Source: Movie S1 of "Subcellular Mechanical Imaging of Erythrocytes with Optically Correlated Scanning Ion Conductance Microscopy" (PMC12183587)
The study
The authors build a pressurized scanning ion conductance microscope over an inverted optical microscope. A nanopipette (inner tip diameter about 220 nm) maps the height and stiffness of living human red blood cells in PBS, settled on poly-L-lysine-coated glass.

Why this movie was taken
It records the calibration that links camera pixels to the XY piezo coordinates of the pipette, using images with the pipette extended and retracted. It is a computer screen recording, not a stiffness scan. The window shows the grey, label-free live camera image, with red blood cells and the pipette's shadow, an exposure slider, "Live" and "Remote Capture" lights, and an FPS (camera frame rate) trace. The black area on the right is outside the window. The taskbar clock reads 8:36 AM in the first frame and 8:37 AM in the last; there is no scale bar. Whether these cells had any treatment is not stated.

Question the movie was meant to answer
Where does the pipette appear in the camera image during calibration, and what else in the image or the controls changes?

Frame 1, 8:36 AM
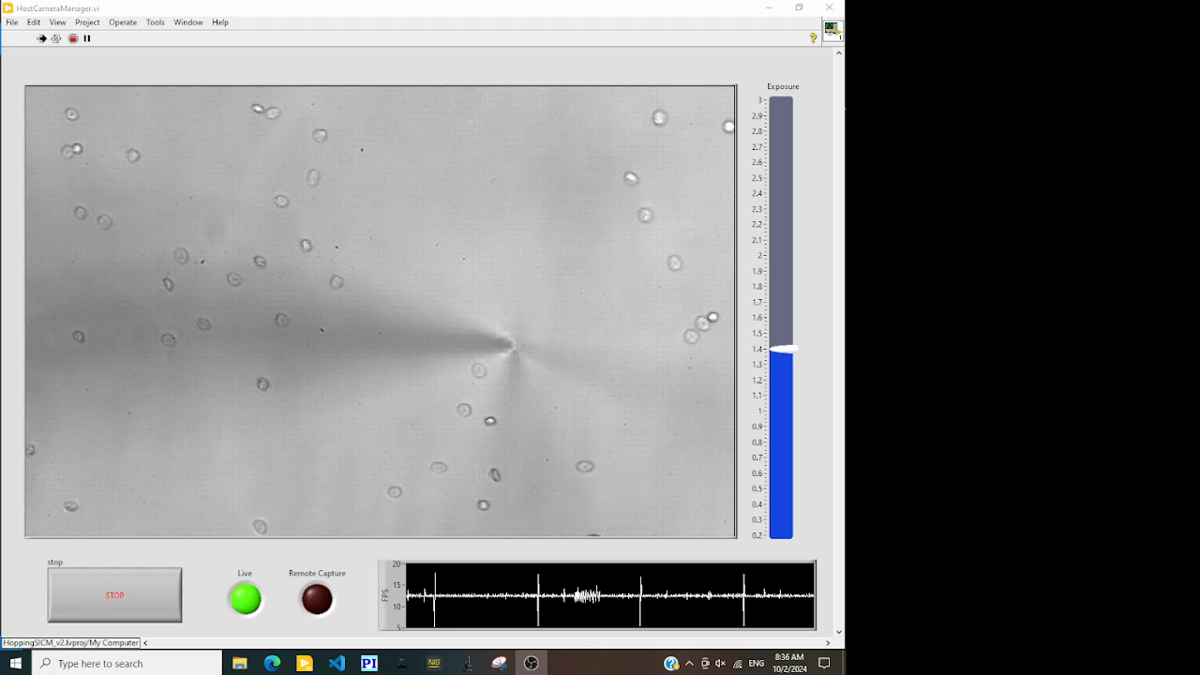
Living human red blood cells sit sparsely on poly-L-lysine glass, whose positive charge holds their negatively charged surface in place. Each cell is a haemoglobin-filled bag without a nucleus. From other work, its shape and stiffness come from a lipid bilayer tied to an elastic spectrin-actin skeleton, with cell volume and haemoglobin viscosity also contributing. In the SICM, ion current through the pipette falls as its opening nears a surface, so height can be sensed without contact; applied pressure can then deform the membrane and report local stiffness. This recording precedes such probing: it links pipette position to the camera image, so that a chosen cell can be targeted.

Most cells are separate, with a few pairs or small clusters. Many show round or oval outlines, some with a central feature, while a few are small and strongly refractile, perhaps tilted, rounded or less firmly settled; label-free contrast cannot decide. The pipette's broad shadow narrows to a blunt tip just beside one cell. Its end is soft and shows no resolved opening while the cells are in focus, so the pipette is probably held somewhat above them, though its height is not measured here. The camera is live near 12–13 FPS, with brief, evenly spaced spikes, exposure is about 1.4, and Remote Capture is unlit.

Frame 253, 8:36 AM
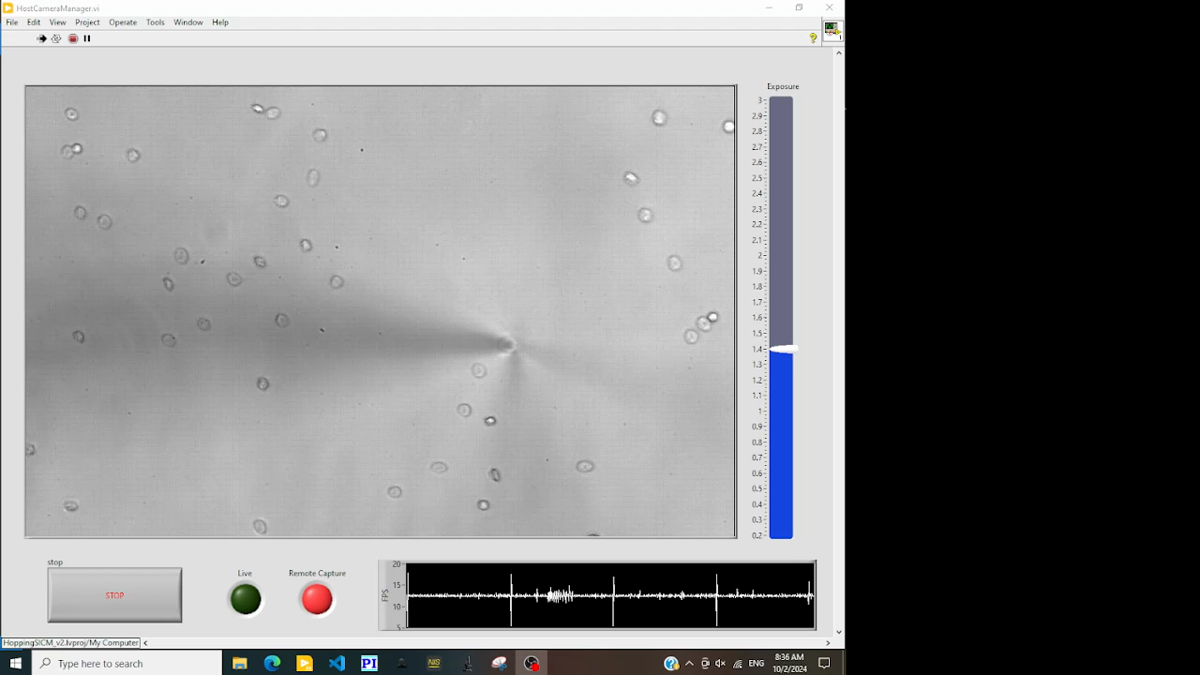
Nearly all the red cells hold their positions and outlines, and the pipette stays beside the same neighbouring cell with its soft tip unchanged. No cell visibly detaches, swells or lyses. This fits firm attachment to the poly-L-lysine, although the nanometre-scale membrane flicker known from other work on red cells would not be resolved here. One cell, in the three-cell cluster ahead of the tip, is less firmly held: it has slipped around its bright neighbour by roughly half a micrometre at a usual cell diameter.

What changes otherwise is the acquisition: Live goes dark and Remote Capture lights, with exposure still at about 1.4. The FPS trace scrolls while Live is on, then stops advancing after the switch. The calibration software has probably taken over the camera to record its first image of the pipette, using the stationary cells as a fixed background. The display holds one unchanging image during the capture, so the cells' stillness counts as evidence only for the earlier live part. The tip shows no resolved opening, so this first image is more likely the retracted one, and nothing indicates that it is pressing on a cell.

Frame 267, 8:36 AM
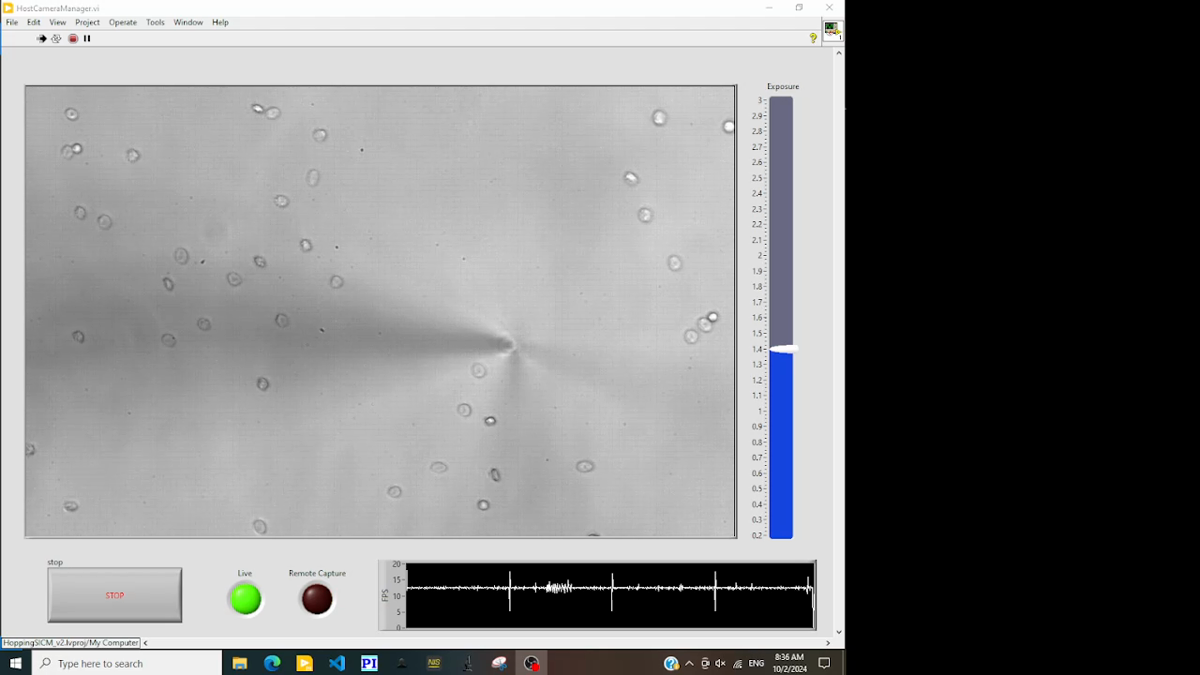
The red cells come through the remote capture in the same places and with the same outlines, including the cell beside the pipette tip. Live is lit again, Remote Capture is dark and the FPS trace has advanced slightly, so the image is probably fresh. This eases the earlier concern about a held image: the cells do seem to have stayed attached across the capture, as expected if poly-L-lysine holds their negatively charged surfaces. They can therefore serve as fixed landmarks for the calibration. Small membrane fluctuations or nanometre indentations remain undetectable here.

The tip has the same sharp shadow at the same site, so no completed retraction or sideways step is visible. A brief move and return during the capture cannot be excluded. The newest FPS value plunges toward zero, extending the axis to 0, probably because the capture left a long gap between live frames. It reports camera timing, not a cellular response; exposure stays near 1.4.

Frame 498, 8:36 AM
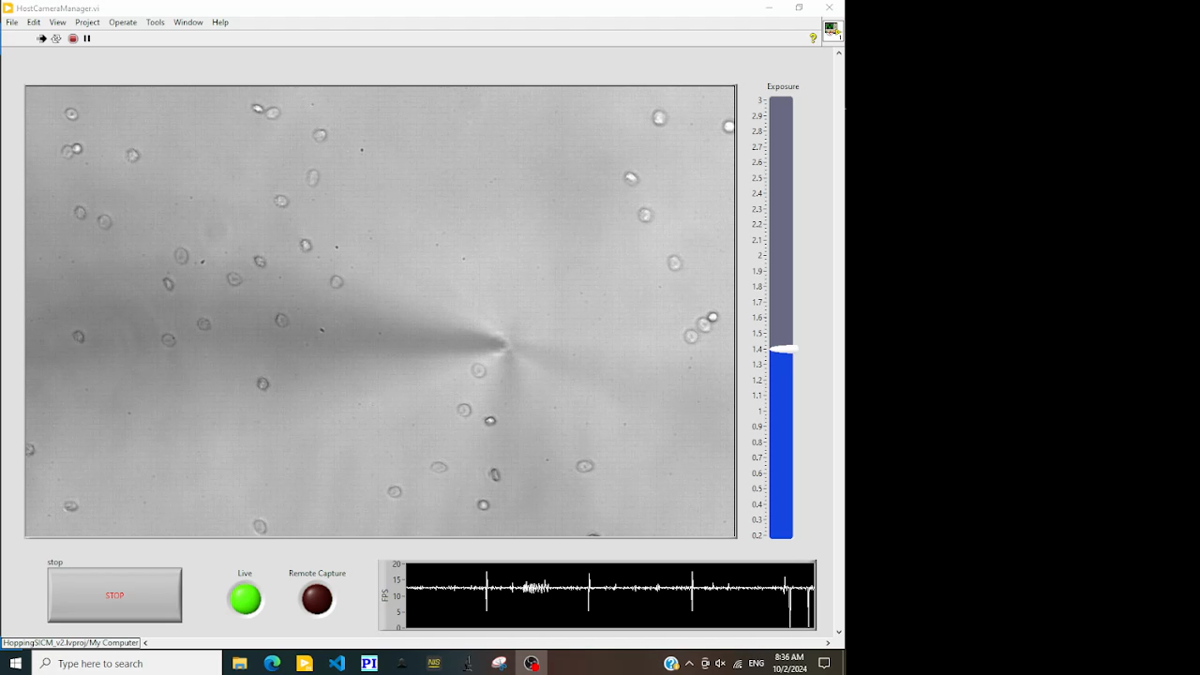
The red cells stay anchored and keep their outlines while the pipette changes position near them. The tip first resolves into a small dark point beside its neighbouring cell, probably because it is lowered toward the cells' focal plane. A second remote capture follows with that point still visible. Live viewing then resumes, and the tip has lost its dark point, looks softer and sits slightly back toward the shank, by less than a cell width. The cells stay equally sharp, so the pipette moved rather than the sample or focus; retraction is likely, perhaps with a small sideways step.

The adjacent cell shows no visible dent, displacement or lysis, so nothing suggests damaging contact, though nanometre indentation would be missed. The FPS trace now carries two drops, consistent with one interruption per capture; exposure is unchanged. The soft first capture and sharp second one probably form a retracted-then-extended pair at this site.

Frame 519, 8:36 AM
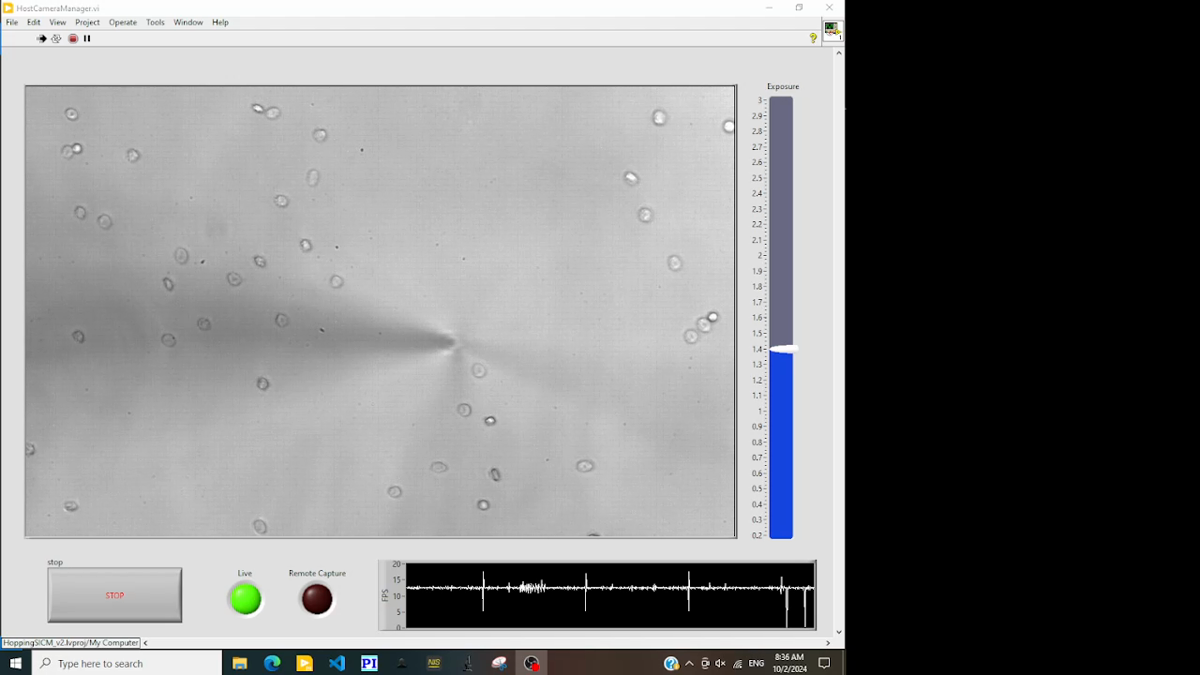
The red cells stay fixed while the retracted pipette travels past them, which is what a coordinate calibration needs: a moving probe against a stationary cell layer. The tip slides steadily back toward its shank by about three to four cell widths, perhaps 25–30 µm if these cells have the usual 7–8 µm diameter. It passes alongside its nearest neighbour and ends on that cell's other side. The tip stays about equally soft throughout, so this is mainly sideways travel at a near-constant height, probably driven by the XY piezo. The small step back in my last note was probably the start of this move.

The neighbouring cell is neither dragged nor visibly deformed, consistent with the tip clearing it and with firm attachment to the poly-L-lysine. Brightness around the cells shifts only as the pipette's shadow crosses them. Live stays lit, Remote Capture stays dark, exposure is unchanged, and the FPS trace scrolls without a new drop, so no further capture is evident.

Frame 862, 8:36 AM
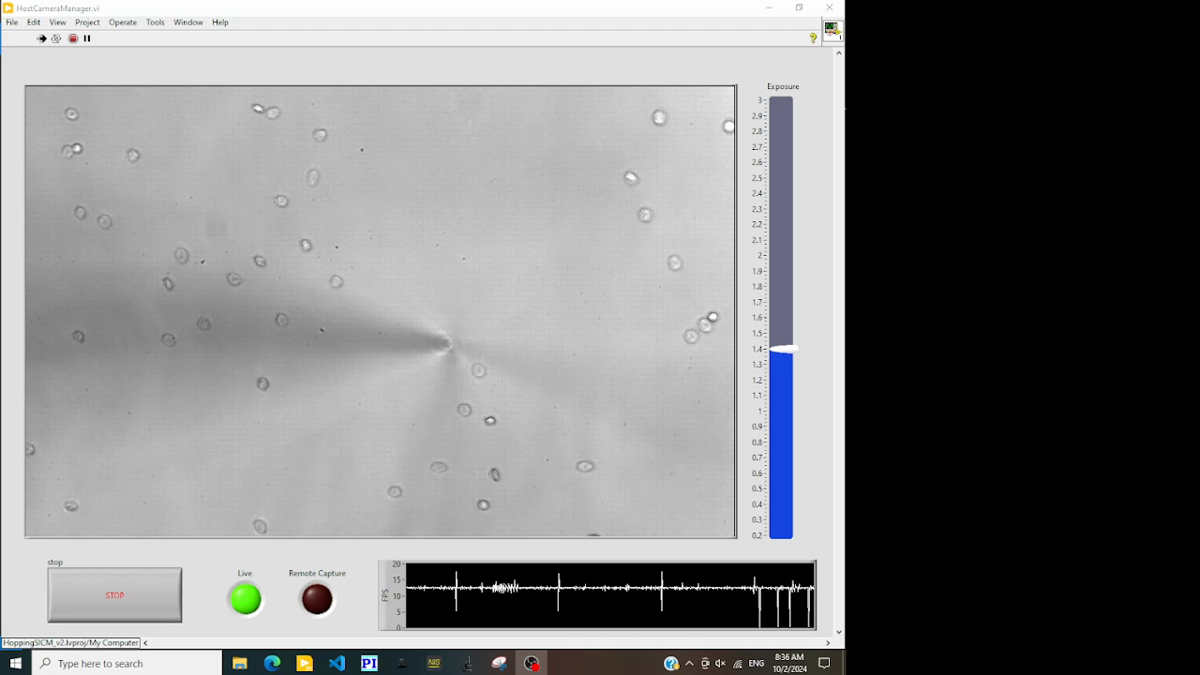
The red cells remain an anchored, almost unchanging background while the pipette completes a second pair of calibration captures at its new site. The tip first drifts back a fraction of a cell width, finishing the earlier sideways travel. A remote capture then runs with the tip soft. Live viewing returns, the tip gains its small dark point, and a second capture runs with that point sharp. By the current frame Live is back and the point has gone at almost the same place, so this is mainly vertical motion: extend, then retract. Measured between the two dark points, this site lies about four cell widths, or 31 µm at a usual cell diameter, from the first.

The neighbouring cells keep their position, outline and focus, with no visible sign of contact. Because they stay still, comparing the two images would probably cancel them and leave mainly the tip. Two new FPS drops make four, again one per capture, while exposure is unchanged.

The order repeats that of the first site, soft capture then sharp capture, which strengthens the reading of a retracted-then-extended pair.

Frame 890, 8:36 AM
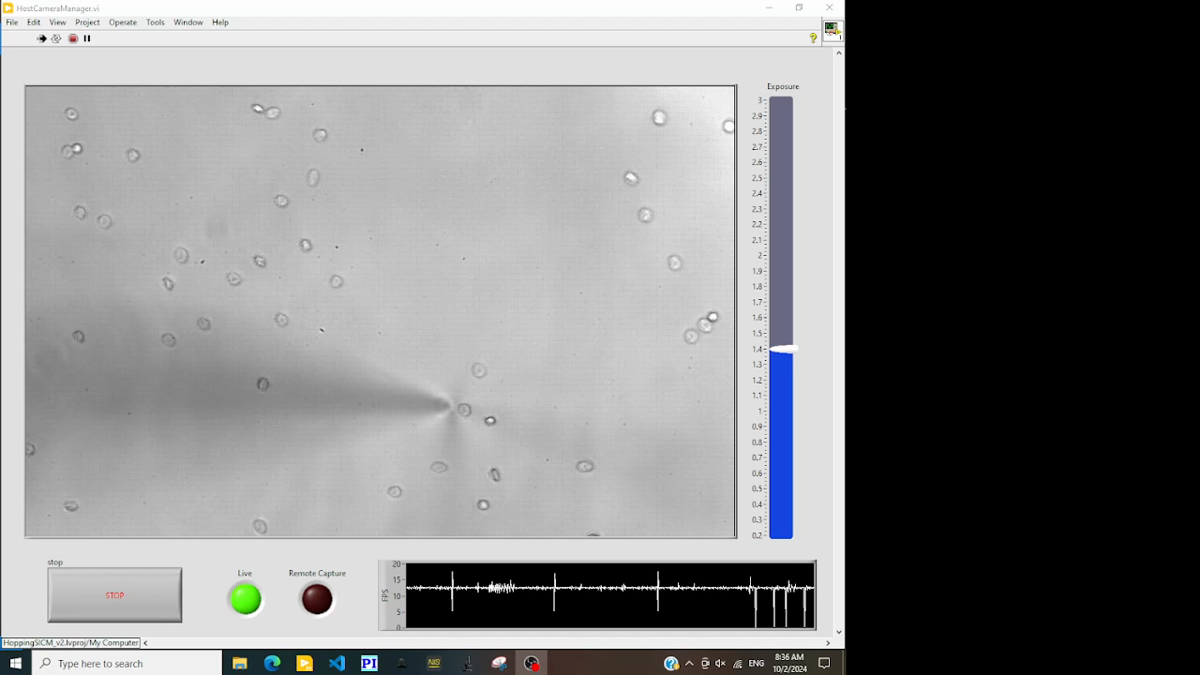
The red cells again serve as the fixed reference, this time while the retracted pipette travels crosswise to its shank. The tip moves fairly steadily by about four cell widths, perhaps 30 µm if the cells have their usual diameter, and stops almost against the outline of another cell. With almost no shift along the shank, this move is close to perpendicular to the earlier one and similar in length. The software is therefore probably sampling the second piezo axis: two independent directions are enough to work out scale and rotation between piezo and camera.

The tip stays soft, so it probably keeps its retracted height. The cell it now adjoins in projection is not pushed or visibly distorted, but closeness in this view does not mean contact. Cells in the shadow's path darken or brighten as it passes, which is blocked illumination rather than any change in haemoglobin. Live stays lit with no new FPS drop, so this site has not yet been captured.

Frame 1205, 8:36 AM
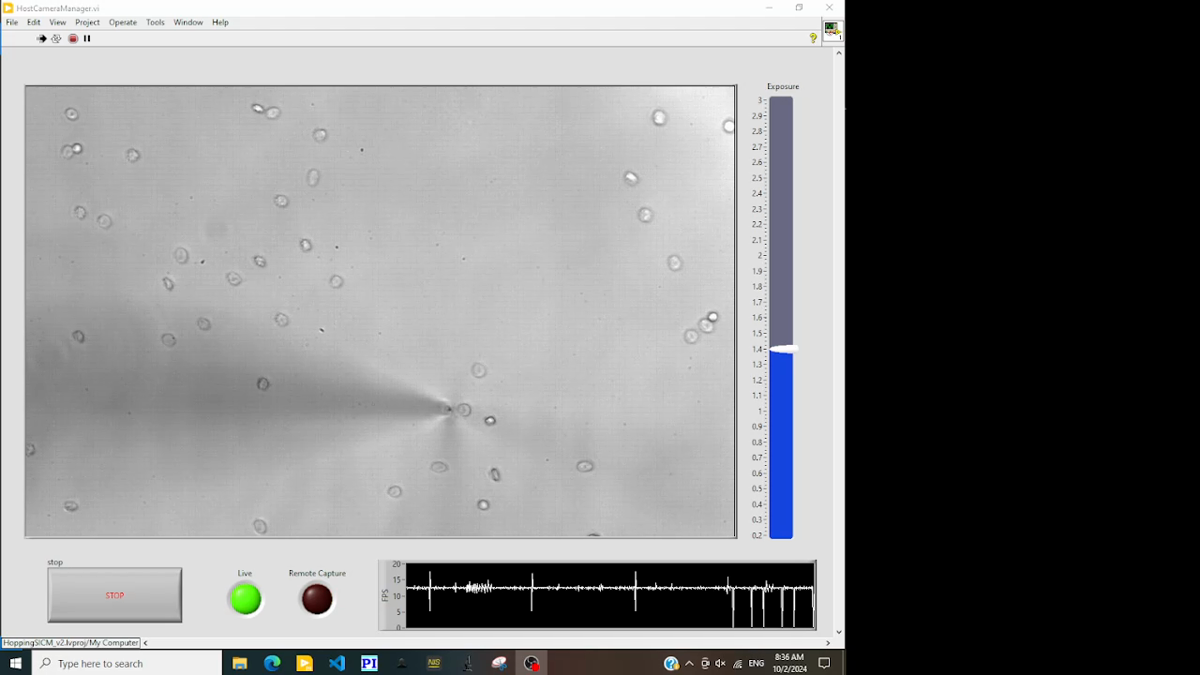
The red cells around the pipette stay anchored while it completes its third pair of calibration captures, now beside the cell reached by the crosswise move. The tip first settles slightly farther along that direction, by less than half a cell width. One remote capture runs with the tip soft. Live viewing then returns, the tip gains its dark point at nearly the same place, and a second capture runs with the point sharp. This repeats the likely retracted-then-extended order, and three non-collinear sites would suffice to fit a planar piezo-to-camera map.

Live is back, but the point remains, so the pipette has probably not yet retracted. The resolved tip lies outside the neighbouring cell's outline, by roughly half a cell width, so it was probably lowered over glass rather than membrane. That cell keeps its outline and position, with no visible response. Farther off, in the three-cell cluster, the middle cell slips a little more around its bright neighbour, by about half a micrometre, while the other two hold. Two new FPS drops make six, one per capture; exposure is unchanged.

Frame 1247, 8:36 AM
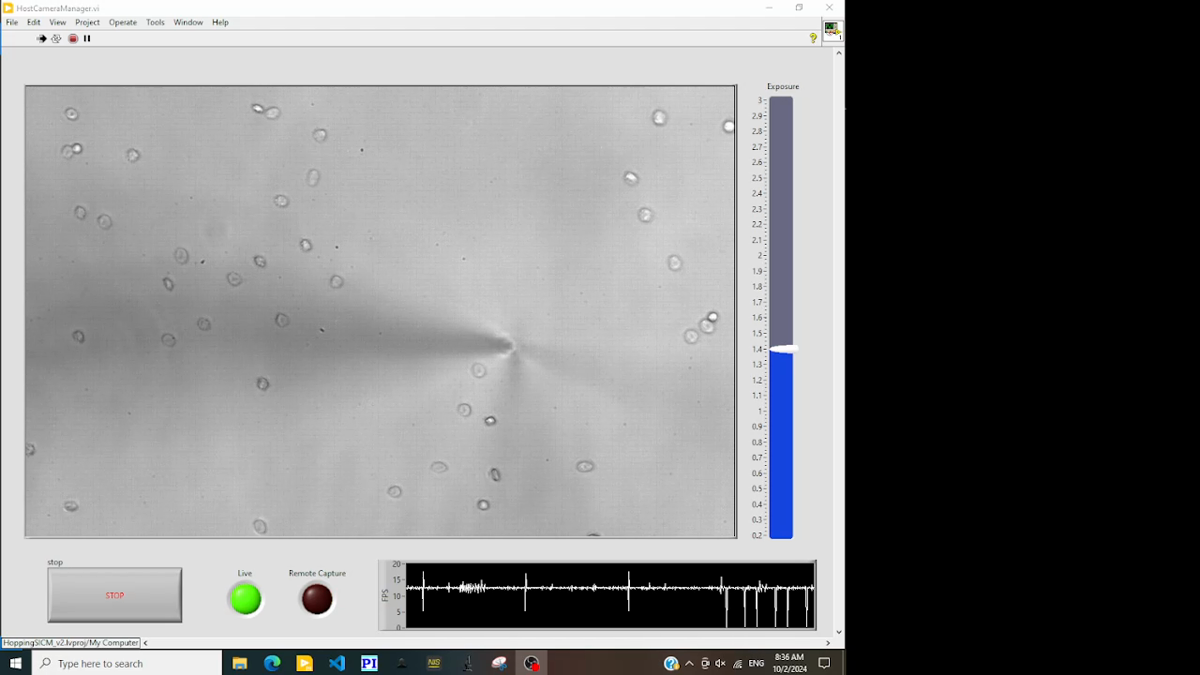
The red cells stay anchored while the pipette leaves its third site and returns toward the first, so the cell layer now checks the probe's path as well as recording it. The tip first loses its dark point almost in place, showing the retraction I said had not yet happened. It then makes a diagonal move of about six cell widths, near 44 µm at a usual cell diameter. This reverses the two earlier perpendicular moves, bringing the tip back beside its original neighbour. The software has probably finished sampling both piezo axes and sent the pipette home, though a fourth site remains possible.

On the way, the soft tip crosses that neighbour in projection, yet the cell keeps its place and outline. This supports clearance above the membrane, since a scraping glass tip would probably drag or deform it; a brief nanometre-scale effect would be missed. Live stays lit, exposure is unchanged, and the trace still carries six drops, so no new capture is evident.

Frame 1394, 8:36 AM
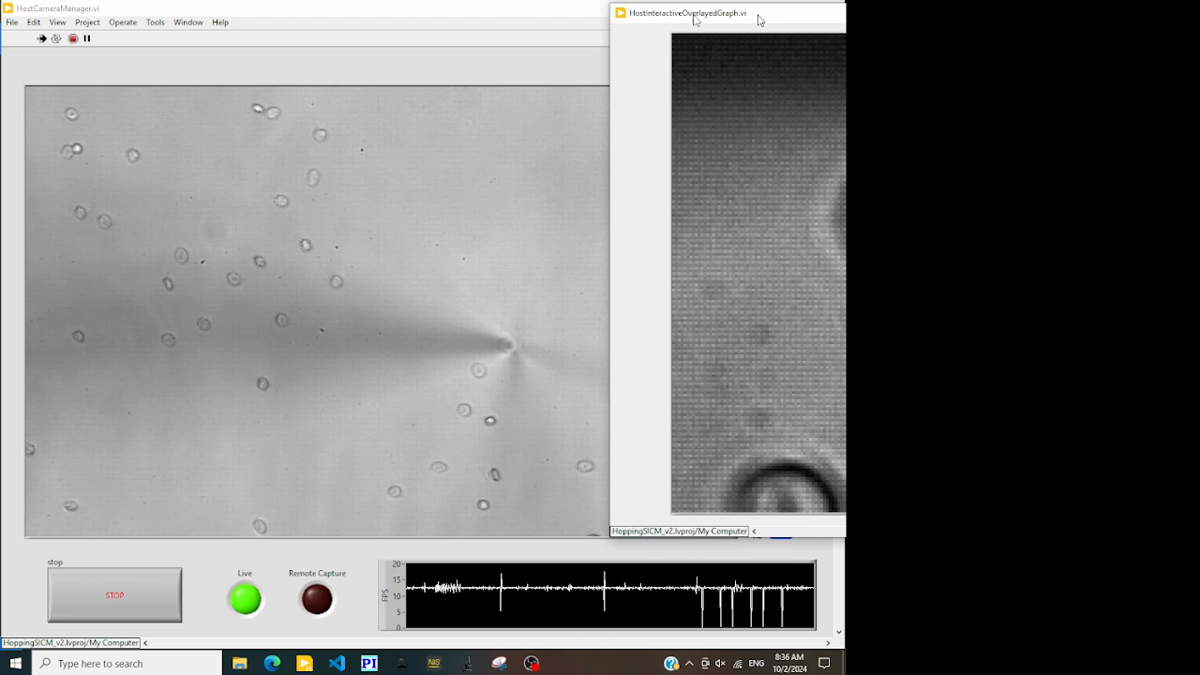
The red cells remain attached and unchanged while the pipette rests, retracted, beside its original neighbour. The tip keeps its soft shadow with no travel or new dark point, Live stays lit, and the FPS trace scrolls on with the same six drops. This favours calibration having finished after three sites and makes the fourth site I left open less likely.

By the current frame a second window, titled as an interactive overlaid graph, covers part of the field, so the cells beneath it are hidden rather than detached. It shows a coarsely magnified grey image with part of one rounded, dark-rimmed cell and the edge of another object. The rim and paler interior are probably a red cell's refracting edge and centre, but defocus could produce similar contrast, so they do not measure thickness or stiffness. The window is probably for relating piezo coordinates to individual cells, though no overlaid markers are visible yet. Exposure stayed near 1.4 until the window covered its slider.

